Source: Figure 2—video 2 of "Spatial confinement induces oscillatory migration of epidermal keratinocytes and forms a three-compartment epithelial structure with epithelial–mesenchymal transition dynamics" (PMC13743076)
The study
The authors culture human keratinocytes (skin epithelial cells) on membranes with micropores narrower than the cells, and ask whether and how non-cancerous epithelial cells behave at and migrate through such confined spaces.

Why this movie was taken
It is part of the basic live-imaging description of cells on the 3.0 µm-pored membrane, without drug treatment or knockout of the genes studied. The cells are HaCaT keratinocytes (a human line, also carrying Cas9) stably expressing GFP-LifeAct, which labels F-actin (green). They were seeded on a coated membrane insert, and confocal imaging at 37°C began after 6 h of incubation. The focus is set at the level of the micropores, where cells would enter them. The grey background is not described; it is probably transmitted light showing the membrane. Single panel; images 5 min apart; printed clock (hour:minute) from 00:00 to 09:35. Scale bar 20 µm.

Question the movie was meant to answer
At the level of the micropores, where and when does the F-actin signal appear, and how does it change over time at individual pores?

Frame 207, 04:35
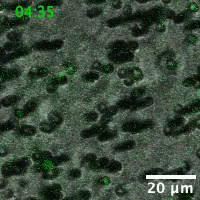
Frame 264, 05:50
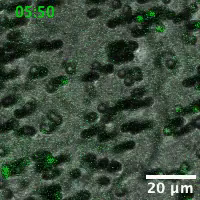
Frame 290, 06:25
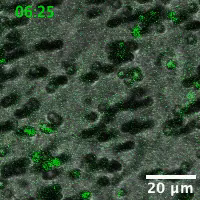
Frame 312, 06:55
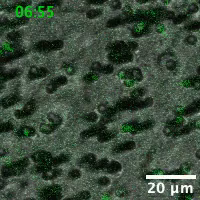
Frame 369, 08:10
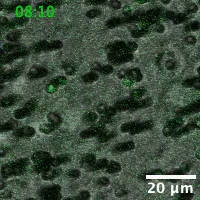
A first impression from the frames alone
Neighbouring pores exchange F-actin in turn. LifeAct fills the upper opening, then both, then mainly the lower, within about 20 minutes at 05:00-05:15 and again at 05:55-06:15. A further shift from lower to upper occurs around 08:15-08:40. Repetition in the same pair while nearby pores do other things suggests coupled protrusions, perhaps one cell whose protrusions compete for actin, membrane or pressure. The background predicts entry into pores but not ordered exchange. Both openings are sometimes positive together (06:20, 08:45), so exclusion is not strict, and two independent cells could give the same pattern.

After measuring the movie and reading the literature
Neighbouring pores light up in turn by chance
In one pair of neighbouring holes in a membrane, actin-rich protrusions of skin cells appeared first in the upper hole and then in the lower one on two occasions, but such hand-offs were no commoner than chance in that pair or among the neighbouring holes of two movies.

Human keratinocytes on a membrane with 3 µm pores push actin-rich protrusions into the holes and withdraw them. The first reader saw two neighbouring holes fill in turn and proposed that one cell's protrusions compete.

The deciding tests, cell outlines, depth and blocking one pore, cannot be run on a single-plane movie. The test that can be run came out against the proposal.

Two of the three passages are real. The upper site was bright at 05:00-05:10 and the lower at 05:10-05:15, and the order repeated at 05:55-06:15, with peaks of 60-90 over a noise SD near 3 (images). The later reverse passage is loose: both sites go dark at 08:25 and light together at 08:20 and 08:45.

In this pair, 2 of 11 upper episodes handed off to the lower site and 0 of 6 lower episodes handed back. Chance gives about 1, so two is unremarkable (p 0.30), although so few events have little power. The sites are lit together in 4 of 59 active-period images, against 5.4 expected.

Pooling neighbours is more informative. With slow activity preserved, pores 5-8 µm apart made 32 hand-offs against 32.6 expected in this movie (56 ordered pairs) and 33 against 35.1 in video 1 (80 ordered pairs). Eight of those 56 pairs had two or more hand-offs, as had 17 of 120 sampled distant pairs, so this pair is not special. Exchange planted in 30% of episodes would have cut same-time activity to 0.60 of chance; 1.04 was seen.

Some results went against my first reading of independent pores. Close pores light together more often than chance: 69 images against 48.9±5.5 at 3-5 µm here, and a smaller excess in video 1. One cell serving neighbouring pores, or optical spill, could explain this, but it is not turn-taking. A whole-movie correlation of the two sites and an early excess of hand-offs looked positive; neither survives once slow activity is kept.

I therefore favour brief protrusions that share slow local activity and sometimes fall in sequence (about 80%). A cell sweeping past remains possible: a bright blob vanished as the signal moved on, though at 05:15 three sites lit at once. One cell shifting between pores is also possible for these two episodes.

The paper reports in-and-out movement pore by pore; its figure images could not be opened. The nearest opened paper, PMC12757058, shows seesaw competition between arms of one branched cell. Nothing positive is left as new.

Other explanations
1. One cell whose protrusions compete (about 8% for this pair). For: two similar passages and a precedent in branched cells. Against: no excess hand-offs or exclusion. Deciding tests (cell outlines, z-stacks, blocking one pore) cannot be run here.

2. A cell or its edge sweeping over the area and dipping into pores in sequence (about 10%). For: a bright out-of-focus blob lies just above U until 05:10 and is gone at 05:15; a second slot nearby lights upper end at 05:50 then lower end at 05:55-06:00. Against: at 05:15 both ends of that slot and L are bright together, which is not one ordered sweep; no cell outline is visible.

3. The slots join inside the membrane and one protrusion switches branch (about 2%). Their dark tracks seem to touch. Single plane, untested.

4. Display artefact (under 1%). Duplicates, blur and drift were handled and the sites are resolved. Spill could mask weak exclusion at 3-5 µm, less so at 5-8 µm.

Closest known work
Nearest opened: PMC12757058 (passages read). Seesaw oscillations of actin-rich tips between competing arms of one branched endothelial cell, with a model. Same idea as the first reader's; it differs in using hexagonal adhesive networks with whole cells visible. It cites Ron et al., Nat Phys 2024, for single junctions (not opened).

PMC13743076 (source, opened): same cells and pore-by-pore oscillation; no neighbour test in the passages read.

PMC10150694 (passages read): competing fronts of one neutrophil-like cell in a forked channel, where one front wins.

PMC10202956 (abstract only): wave-like podosome coordination; smaller structures, no pores.

Left as new: nothing positive; only a negative test of neighbour exchange in two movies.

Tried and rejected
Full-length correlation of U and L (p<0.01) was rejected because both sites are nearly silent before about 5 h. Full-length circular shifts gave excess hand-offs near and far; with the null that keeps slow activity, the near excess disappears. Detrended correlation at 4-7 µm was 0.075, 0.023, 0.000, -0.023 at lags 0-3 (SEM at lag 0 0.031), so no clear delayed anticorrelation. Full independence of close pores was also rejected, because of the excess co-activity. Video 3 has two near pairs, too few to use.

